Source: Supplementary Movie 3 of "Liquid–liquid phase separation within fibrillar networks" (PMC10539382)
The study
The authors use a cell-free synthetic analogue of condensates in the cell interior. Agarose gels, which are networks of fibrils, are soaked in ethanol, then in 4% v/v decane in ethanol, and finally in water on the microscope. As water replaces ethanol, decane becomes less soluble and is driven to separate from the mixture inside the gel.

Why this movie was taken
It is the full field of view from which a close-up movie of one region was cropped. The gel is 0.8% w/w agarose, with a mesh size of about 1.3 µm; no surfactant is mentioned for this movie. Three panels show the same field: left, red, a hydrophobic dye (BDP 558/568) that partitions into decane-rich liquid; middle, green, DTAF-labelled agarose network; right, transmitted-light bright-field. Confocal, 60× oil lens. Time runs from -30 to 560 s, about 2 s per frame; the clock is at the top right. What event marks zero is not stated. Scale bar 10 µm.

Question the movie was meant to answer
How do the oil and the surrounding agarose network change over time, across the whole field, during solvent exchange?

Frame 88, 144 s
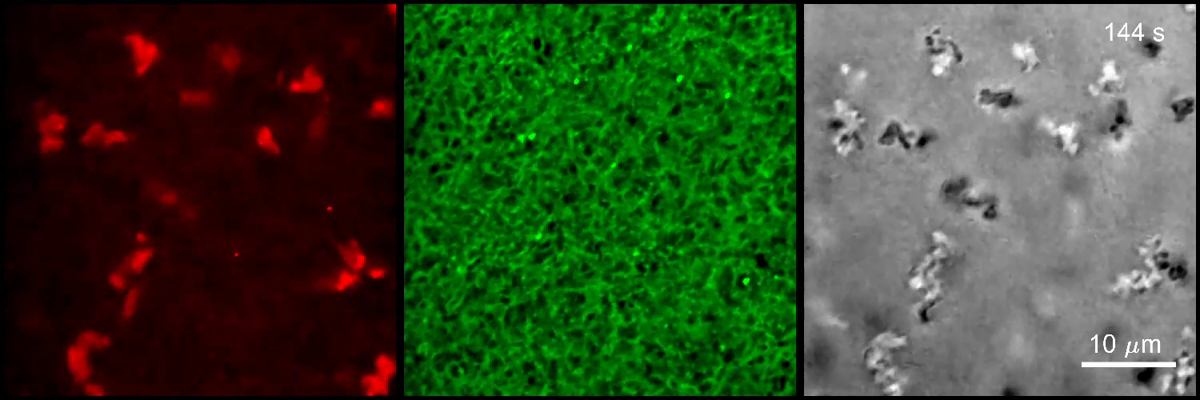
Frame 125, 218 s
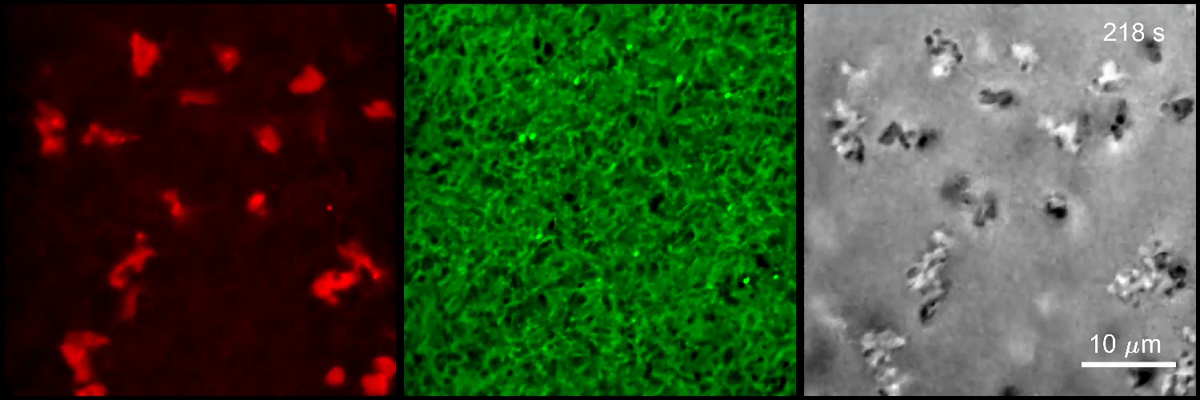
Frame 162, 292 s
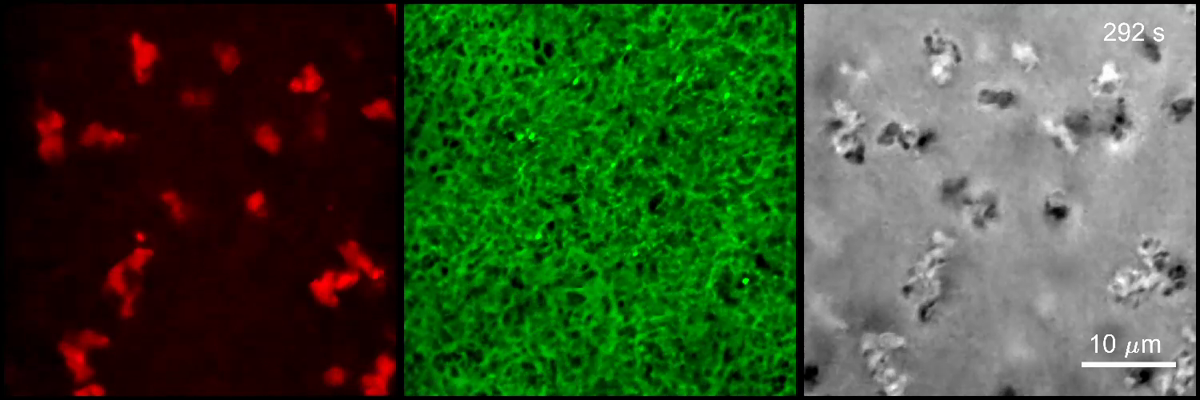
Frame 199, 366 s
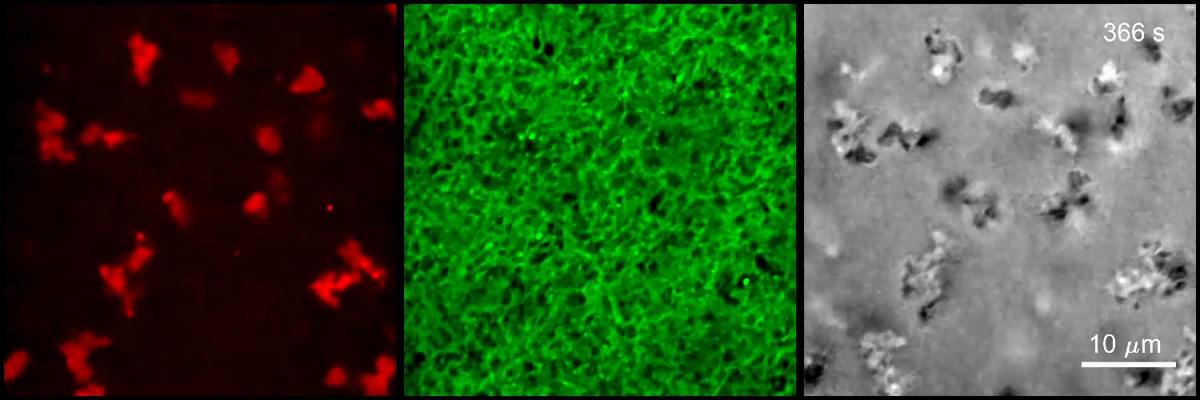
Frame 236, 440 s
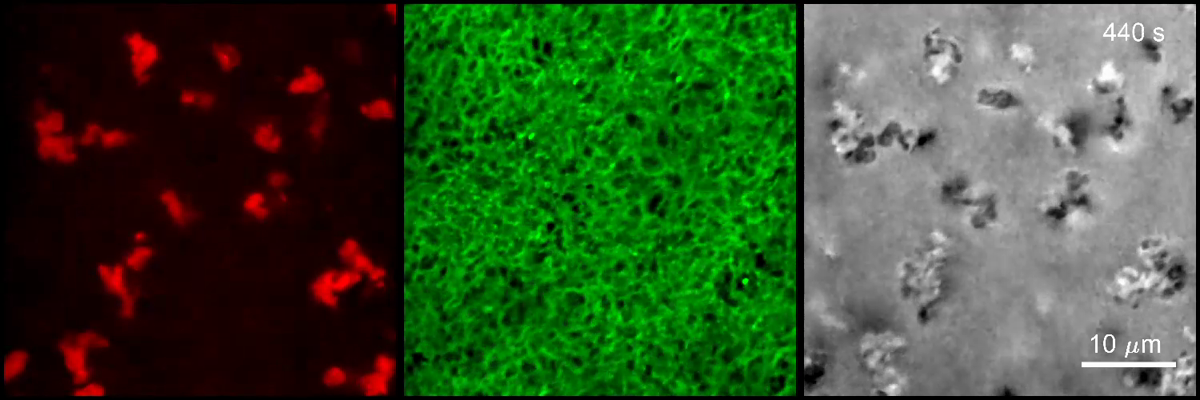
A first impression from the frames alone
Two long-lived tiny dye spots blink out of step at fixed sites, like oil caged in single pores. My notes followed one spot and blamed focus wobble. A second fixed spot is also visible, and the two do not covary. Both show at 144, 366, 390 and 560 s. Only the first is strong at 206-222, 290 and 356 s, while the second is the stronger at 408 and 474 s. Each sometimes smears into a short streak (first near 306 s, second near 526 s). A common focus shift needs the spots at two different depths and does not easily explain the streaks. Caged sub-resolution droplets rattling in pores, or bound to loose fibrils, would fit. Either would be notable, since such small oil should lose decane to the large bodies nearby, yet the spots last over 400 s.

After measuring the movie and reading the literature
Blinking dye spots sit on fixed gel specks
Two tiny blinking dye spots are real, but both sit on fixed bright specks in the labelled agarose, so they are poor evidence for oil droplets rattling in pores; why the dye signal blinks could not be tested.

First, what could not be tested: the chemistry of the specks, dye binding, and raw frames before denoising. The one testable independent gel, Movie 9, does not repeat the effect. The conclusions below concern one field.

The first reader saw correctly. Both spots (2 of 2) stay at fixed places for more than 400 s and flicker largely independently (Spearman 0.31, falling to 0.11 without slow trends). For the first spot this is not compression: the separately encoded Movie 1 follows the same course (r=0.83).

The reading as caged oil fails the reader's own test. Both spots lie on bright specks in the agarose (DTAF) channel, ranks four and five of 792 green maxima away from oil, with offsets of 0.24 and 0.83 pixels. The specks came into view near 112 s, just as the red spots became frequent, and faded with them at about 1000 s in Movie 4, as fixed objects crossing the focal plane would. Lateral motion is only about 55 nm, too little for free rattling in a 1.3 µm pore.

The association predates obvious oil bodies. At -30 to -18 s, 11 of the 12 brightest specks carry red above the 99th percentile of other green maxima, and in 11 of 12 the red flickers over three times as much as the green during the first 60 s. A caged droplet is thus not needed to explain red on a speck. Against a simple rule, only 4 of the 15 brightest later specks carry excess red, so being DTAF-bright is not enough; a droplet pinned to some specks remains possible (about 20%).

What is seen about the flicker: slow changes, mainly in the first spot, follow focus (r about 0.6). Fast changes do not. With green brightness held in a narrow band, the second spot's red still varies by 110-130% and the first's by 43-76%. The fast part belongs to the red channel. Its cause is untested: few photons on a point-scanning detector followed by the Denoise.AI step named in Methods, or dye blinking. Denoising is known to distort intensity. The streaks were not analysed.

The worry that small oil should vanish is also weak: the authors' ripening estimate, scaled to 0.2 µm, gives about ten thousand seconds.

I found no mention of the spots in the text, Fig. 1 or Supplementary Figs 13 and 20. Non-specific binding of hydrophobic dyes is known on other substrates (PMC3774629). Specks do not measurably seed condensates. The practical lesson is narrow: check the DTAF panel before calling an isolated red dot oil.

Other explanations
1. Droplet rattling freely in a ~1.3 µm pore: about 3%. For: flicker at a fixed site. Against: in-plane SD about 55 nm, where free motion of a ~0.4 µm droplet would give roughly 250 nm (my estimate); co-located speck in 2 of 2.
2. Shared z trajectory alone: about 3% for both spots. For: green texture predicts S1 (r 0.59-0.62 shuffled, 0.53-0.59 blocked), red-green Spearman at the S1 speck is 0.51, and both appear and fade with focus. Against: S2 is not predicted (r -0.02 to 0.23), and red varies with green held. Slow changes are focus; fast ones are not.
3. Nanodroplet pinned to a speck: about 20%. For: dye partitions to oil; only some specks carry red later, as selective wetting would give. Against: the speck-red association is already there at -30 to -18 s. But the demixing time is not stated, so very early droplets are not excluded.
4. DTAF bleed-through: about 5%. Against: red varies strongly with near-constant green; most later bright specks have no red; Methods use sequential excitation.
5. Photoblinking of few dye molecules as the fast cause: about 30%. Against for S1: its near-saturated plateau is steady. Noise against blinking was not separable: CV falls with brightness, which both allow, and clipping interferes.
6. Codec: rejected for S1; for S2 not directly tested.

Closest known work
Nearest: PMC3774629 (opened in passages): hydrophobic dyes bind non-specifically and give immobile spots. Same: fixed dye spots not reporting the intended object. Differs: dye-affibody conjugates on passivated glass and cells. Left as new: only the note that in this one gel field dye spots coincide with DTAF specks, with cause unshown.
PMC10539382 (opened): source; same data, spots not described.
PMC8552122 (opened in passages): deep-learning denoising can distort intensities non-linearly; not a test of Denoise.AI here.
PMC10821931 (opened in passages): single-molecule blinking, including a BODIPY dye.
Searches for caged droplets in agarose and specks in labelled agarose found no match; they were few and title/abstract only.

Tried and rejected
Codec artefact (rejected for S1). Single focus trajectory as full explanation (rejected for S2, partial for S1). Free caging (small lateral motion, speck in the same place). Nucleation on specks (no significant enrichment). Bright-field signature: none (rho 0.01 and -0.06). Other recurrent red sites: (278,79) and (176,81) are on top-ranked specks near oil; (33,60) is near oil; (385,330) unresolved. Repeat in Movie 9: negative. Poisson event numbers implied by CV (1.0 and 2.9) were not used as evidence because denoising and display clipping invalidate them.

